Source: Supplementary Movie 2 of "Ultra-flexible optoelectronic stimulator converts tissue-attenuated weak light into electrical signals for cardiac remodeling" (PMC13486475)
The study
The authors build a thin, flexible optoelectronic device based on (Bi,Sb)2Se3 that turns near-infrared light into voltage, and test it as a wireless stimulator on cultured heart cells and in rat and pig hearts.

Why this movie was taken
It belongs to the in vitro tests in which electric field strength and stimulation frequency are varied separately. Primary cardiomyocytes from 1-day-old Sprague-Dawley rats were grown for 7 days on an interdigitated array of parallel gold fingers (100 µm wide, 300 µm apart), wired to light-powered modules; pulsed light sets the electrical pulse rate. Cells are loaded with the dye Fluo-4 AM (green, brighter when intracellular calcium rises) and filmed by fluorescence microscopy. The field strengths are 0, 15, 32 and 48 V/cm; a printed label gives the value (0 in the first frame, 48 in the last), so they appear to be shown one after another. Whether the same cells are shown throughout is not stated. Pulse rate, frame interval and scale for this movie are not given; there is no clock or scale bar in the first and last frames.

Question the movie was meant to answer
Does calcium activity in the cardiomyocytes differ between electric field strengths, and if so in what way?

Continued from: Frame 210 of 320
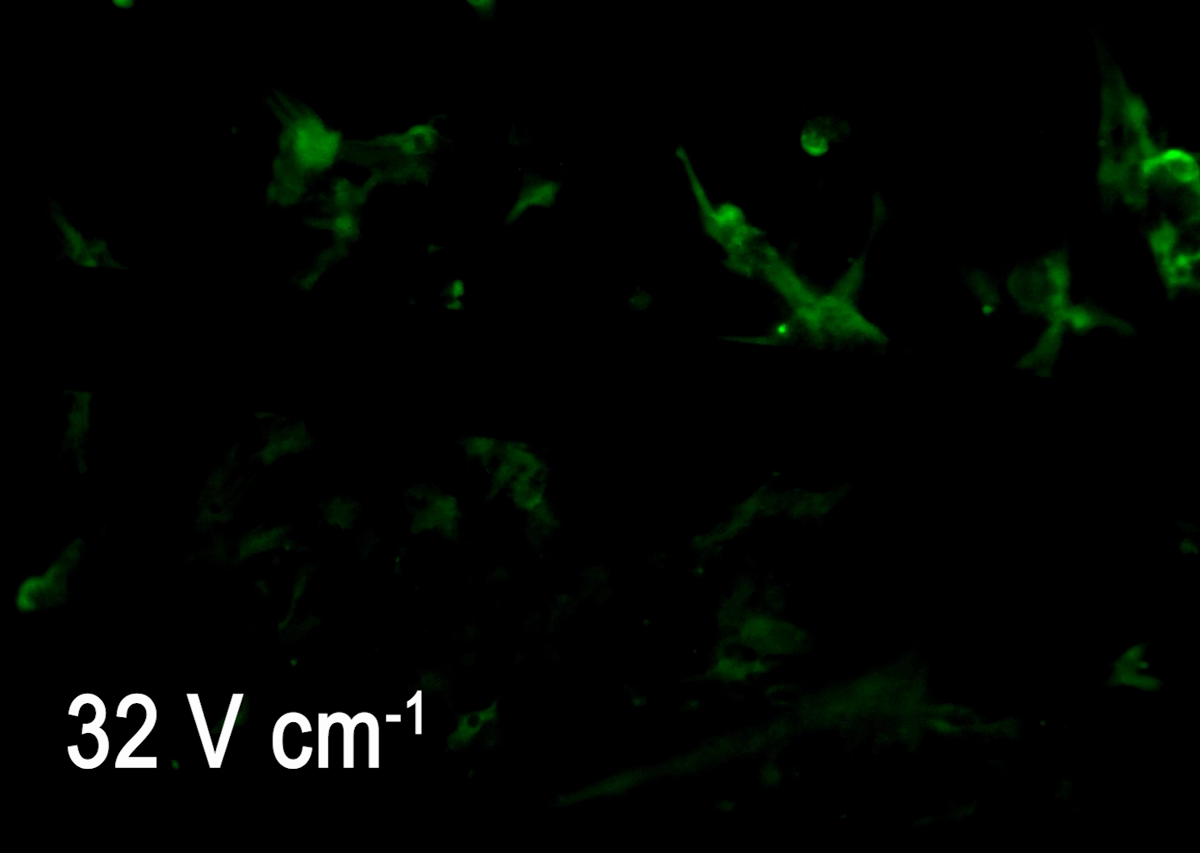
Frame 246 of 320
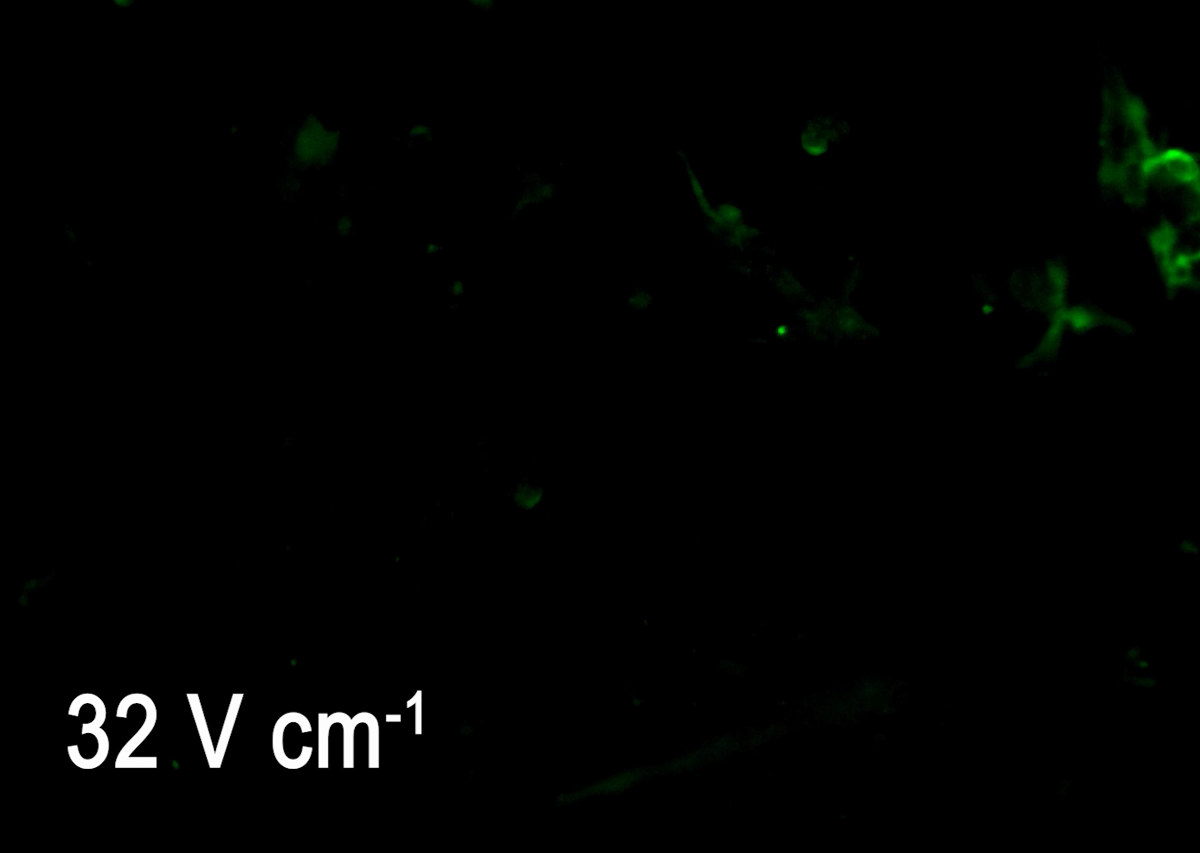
The cardiomyocytes keep the same fast rhythm at 32 V/cm, firing six more shared transients at frames 215, 220–221, 226, 232, 237 and 243. The islands, the long branched cell and the cells beyond the dark strip rise together each time, and by 246 most are near rest again. The spacing is unchanged at about 5.6 frames, so no beat is dropped across the whole 32 V/cm run.

The dense cluster falls only slightly between beats, so lost illumination cannot explain the larger falls elsewhere. SERCA and sodium-calcium exchange probably drive them. The dimmer cells beyond the strip reach lower peaks as the run goes on, while the cluster also fades slowly; bleaching is a simpler reading than weaker release. As the cytosol dims, rounded patches persist in some cells, again consistent with slower nuclear clearance.

The three-armed cell and its neighbour again light a frame ahead at 214, 231 and 242, so their lead belongs to the tissue rather than to one chance beat. The interval is about two-thirds of that at 15 V/cm, although half-decay is similar in frames. A difference in playback speed would stretch both alike, so the faster rhythm is probably real, but different cells could account for it.

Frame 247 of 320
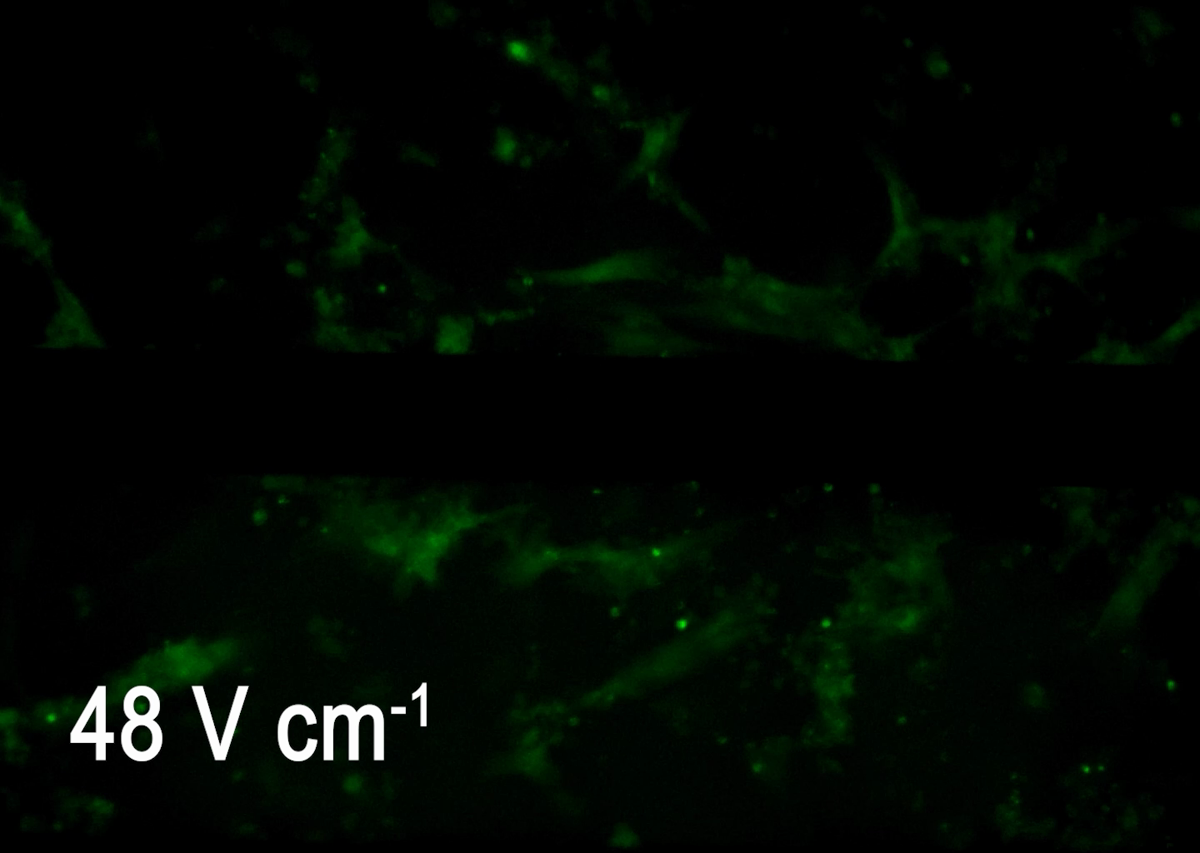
At 48 V/cm the record moves to what appears to be yet another group of cardiomyocytes: the three-armed cell and dense cluster are gone within one frame. Their stronger Fluo-4 signal therefore shows no response to the field. Moderate signal fills whole spread cells on both sides of the dark strip, which fits a shared transient part-way through, but also heavier dye loading or raised resting calcium.

The straight edges cutting across cells support an opaque gold finger. If it is 100 µm wide, several lit profiles exceed 100 µm, so they are either large cells or joined neighbours, and my 50 µm estimates may understate polarisation. Even a 50 µm cell aligned with the field would shift by about 120 mV at each end. Many profiles here lie along or oblique to the finger, but this field could probably excite them too.

Calcium falling to rest and rising together would indicate healthy beating; calcium staying high could suggest membrane damage.

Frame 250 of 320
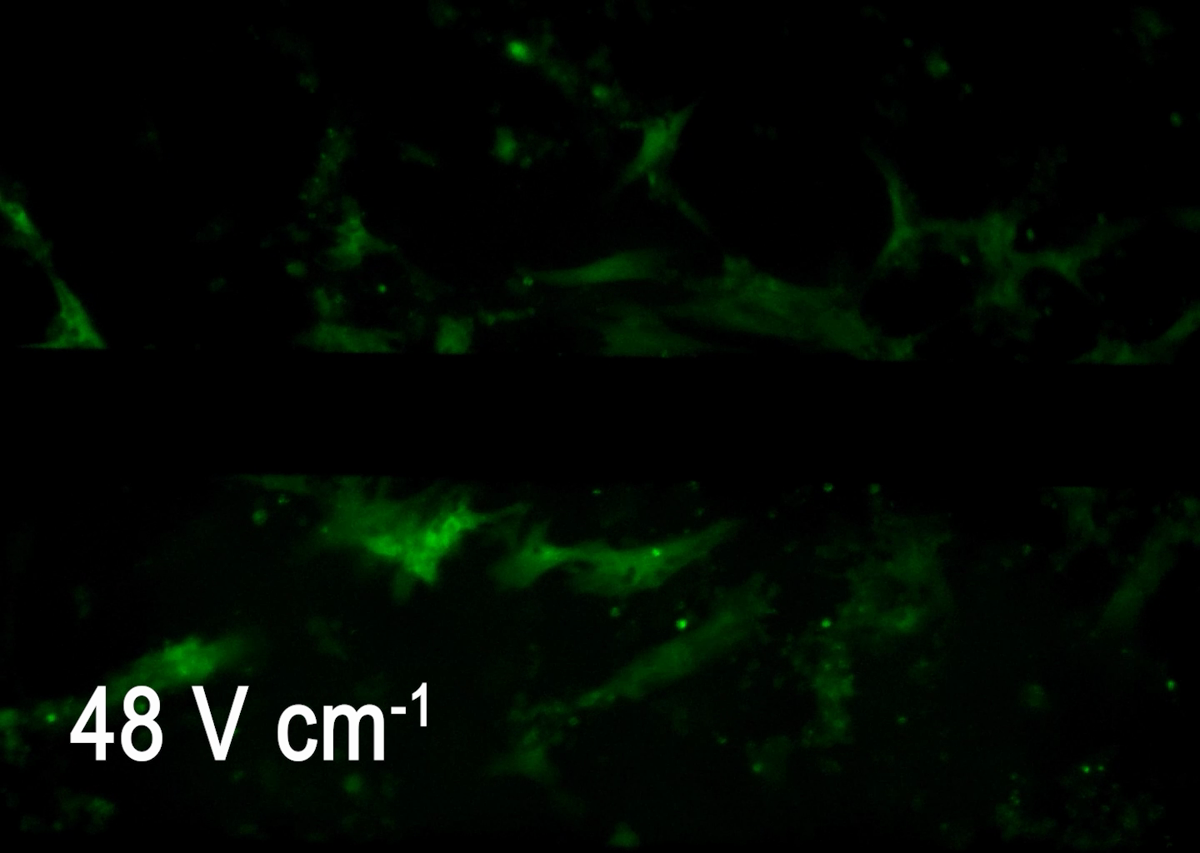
A subset of the cardiomyocytes at 48 V/cm fires a calcium transient. The triangular cell at one end of the strip starts it, brightening by frame 249 while nearly all others are steady. By 250 Fluo-4 rises sharply in the spread cells along the lower edge of the dark strip, and partly in the elongated cell farther from it and the small branched cell near the triangular one. The earlier signal was therefore mostly a resting level or dye load, not a transient part-way through as I suggested. An upstroke this abrupt fits release from the sarcoplasmic reticulum. Dark ovals inside one firing cell could be nuclei lagging the cytosol, or organelles that exclude dye.

A leader followed by its neighbours on both sides fits spread from a starting site, perhaps through cells hidden in the strip, although a shared pulse with different response times remains possible. The long cell and broad sheet above the strip, and many cells toward the far end, barely change. As some responders also lie along the finger, orientation alone cannot explain this; the others may be fibroblasts, inexcitable, or slightly later to fire.

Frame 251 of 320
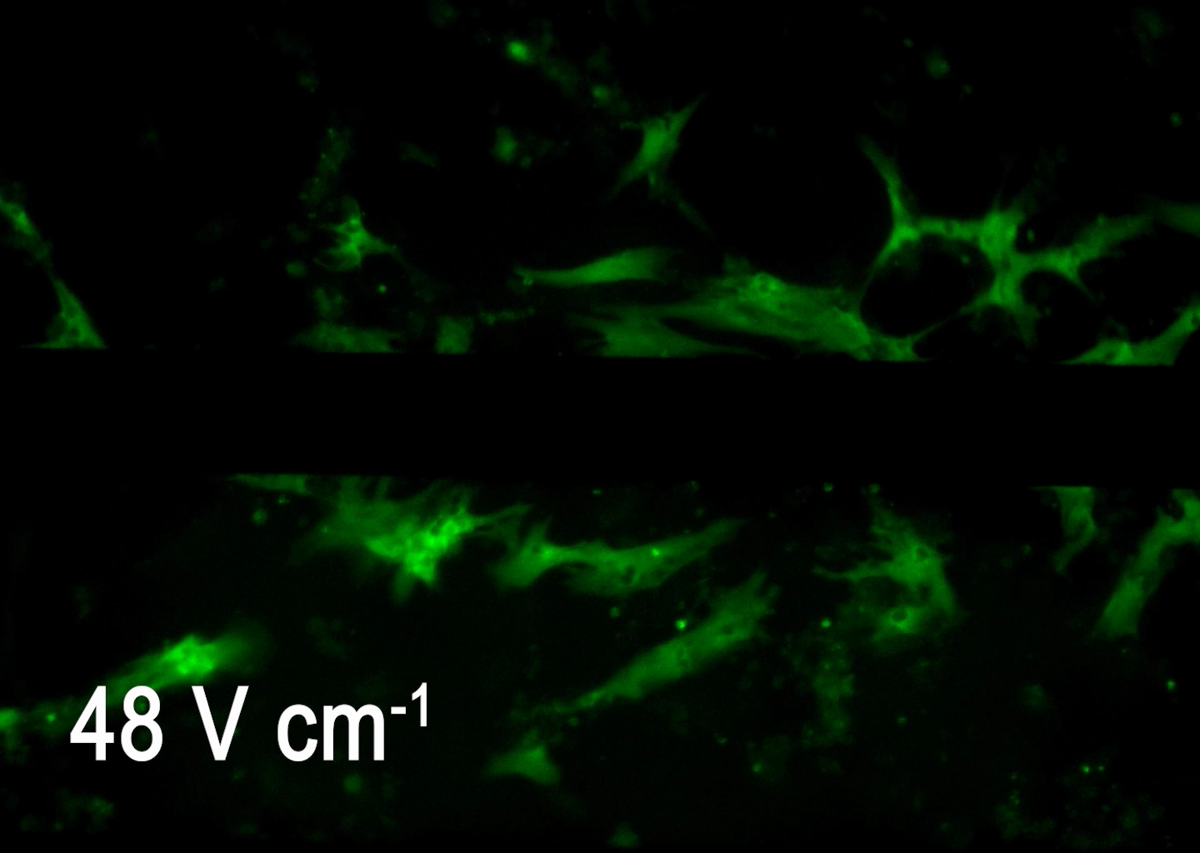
The same calcium transient now reaches the cardiomyocytes that had stayed dim at 48 V/cm. The long cell, broad sheet and large branched cell beside the strip brighten within one frame, as do cells toward the far end on the opposite side. The triangular cell that began the beat is already level, while the lower-edge, elongated and small branched cells keep rising. I can therefore drop the idea that the late cells were inexcitable or fibroblasts: they fired slightly later.

The order runs along the strip, from the triangular cell to the far end, and a thin process joins the sheet to the branched cell, so excitation may have spread through gap junctions. However, confluent neonatal rat monolayers conduct at about 27 cm/s (PMC3564921), crossing a millimetre in about 4 ms, so a lag of one frame implies much slower conduction in this sparse culture, different response latencies or staggered camera readout. A shared pulse remains possible.

Dark ovals with bright rims in newly lit cells could be nuclei whose calcium rises less or later than the cytosol, or dye-excluding structures. Recruitment is now widespread, but one beat cannot show pacing.

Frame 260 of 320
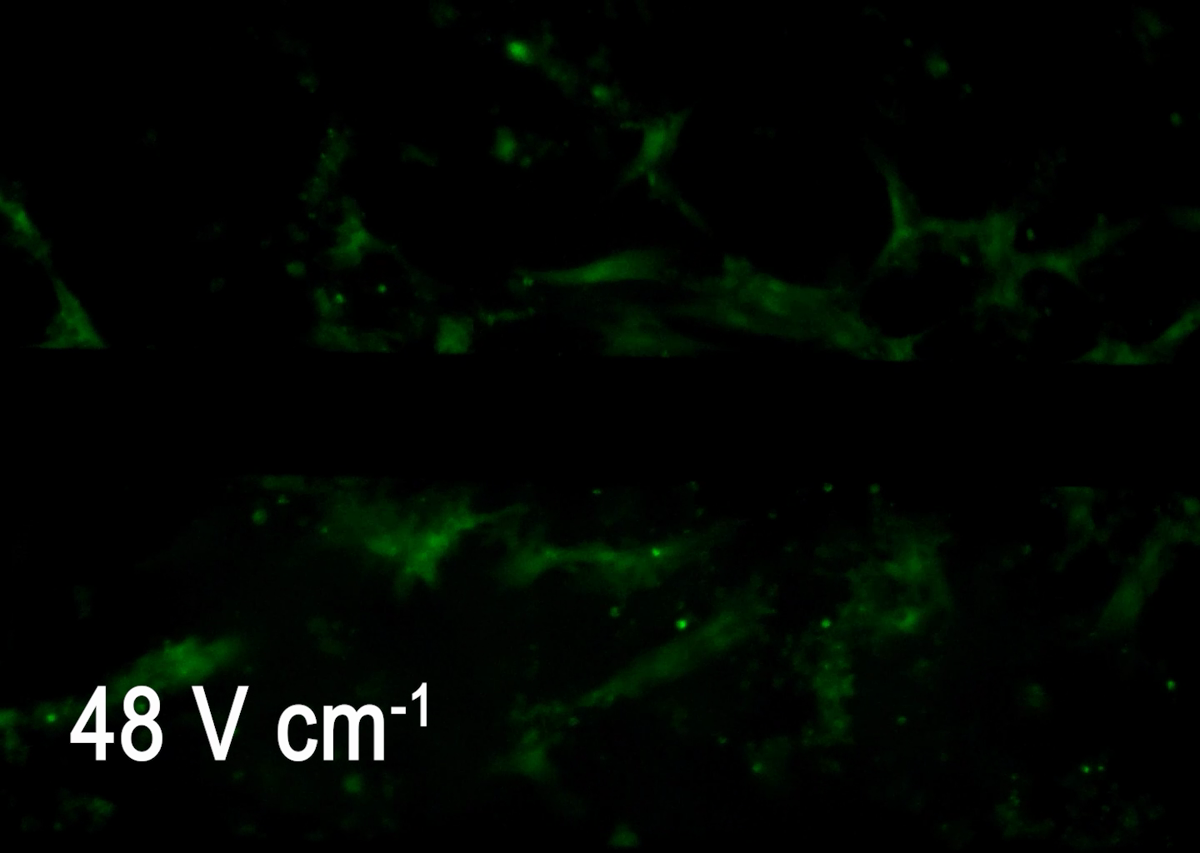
The cardiomyocytes at 48 V/cm fire twice more before they have cleared the first transient, then relax. Fluo-4 dips at frame 253, rebounds at 254, dips again and rebounds at 257, in early and late cells on both sides of the strip, while the compact bright spots hold steady. In the broad sheet and large branched cell each rebound recovers roughly a quarter or more of the signal. Three releases about 3 frames apart therefore summate on unfinished clearance, which is why calcium stays high until 257. This is a shorter gap than any in the weaker-field clips.

After the third release the signal drops in most spread cells by 259–260, so the strongest field has not left them locked in a high-calcium state. SERCA and sodium-calcium exchange are the likely agents, and this recovery argues against gross membrane damage. First and late responders decline together. Half-decay takes a little longer in frames than at 32 V/cm.

At 260 the remaining signal sits mainly in cell bodies, as expected where cells are thicker or nuclei clear slowly. A close triplet could reflect rapid pulses, after-depolarisations or re-entry; these frames cannot tell which.

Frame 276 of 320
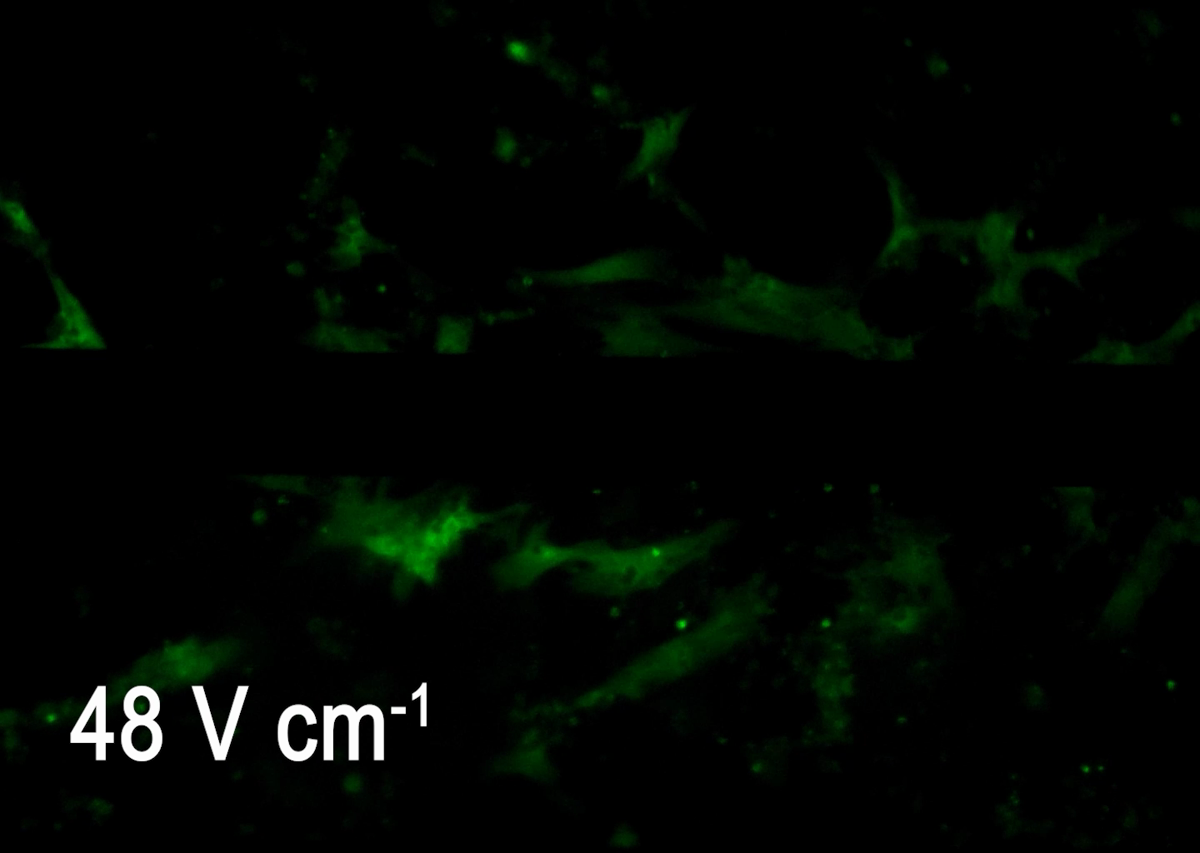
The cardiomyocytes at 48 V/cm finish clearing the triplet, rest for a long gap, and begin another beat. Only the triangular cell brightens slightly at frame 261, with faint changes in a few neighbours, so a local release fails to recruit the field. Fluo-4 reaches its low at about 268, confirming full relaxation. It then creeps up slightly in several cells while the compact spots do not, as could happen if the sarcoplasmic reticulum leaks or slow diastolic depolarisation lets calcium in. By 276 the triangular cell and the spread cells along the lower edge of the dark strip brighten sharply, as expected for renewed release. The small branched cell across the strip is only part-way up, and the elongated cell farther out has not moved.

The triangular and lower-edge cells also led at 250. The long cell, broad sheet and large branched cell rise only slightly so far, so the recruitment order appears to be repeating. This makes a chance difference in latency less likely, and fits spread from a preferred site or consistently lower thresholds in the early cells.

The gap since the last beat at 257 is about 20 frames, far longer than the 3-frame spacing before it and than any gap at 15 or 32 V/cm. Bursting, intermittent capture or a stimulus that pauses could each explain it.

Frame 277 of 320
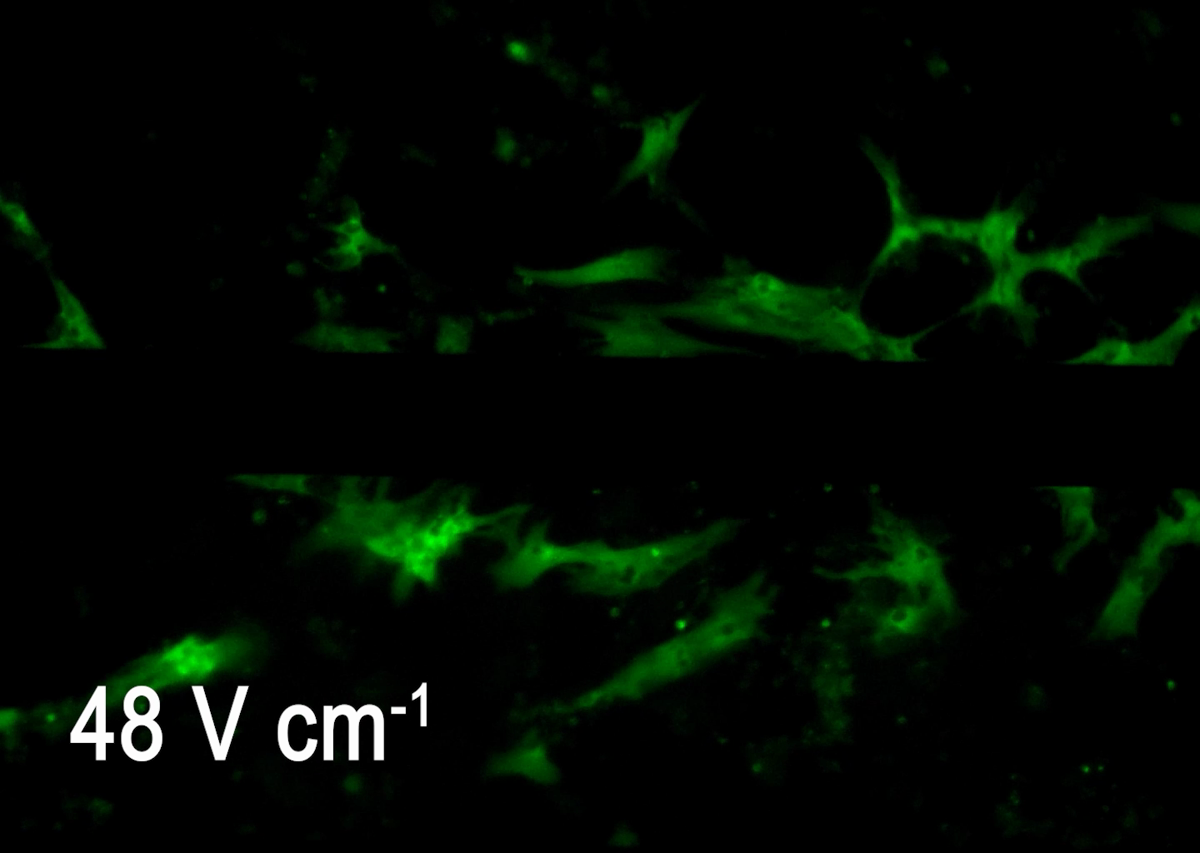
The cardiomyocytes at 48 V/cm complete recruitment for this beat, with the late group firing one frame after the first, as at 250–251. The long cell, broad sheet and large branched cell, and the cells toward that end across the strip, brighten sharply. The triangular cell is already at its peak, while the lower-edge and small branched cells are still climbing.

The lag runs mainly along the gold finger, with cells partway along already intermediate at 276. A field pulse reaches all these cells almost at once, so this gradient fits gap-junctional spread from an early site better than simultaneous direct capture. The thin process between sheet and branched cell lights up again, a plausible bridge. The elongated cell farther from the strip fires only now, though it lies at the early end, so the order is not strict, and camera readout could mimic the lag if beats were locked to it.

Dark ovals with bright rims return in the newly lit cells, again compatible with a weaker or later nuclear rise or with dye exclusion. The same order in two beats that follow different rests points to a property of the tissue rather than chance, but the source of the rhythm remains unknown.

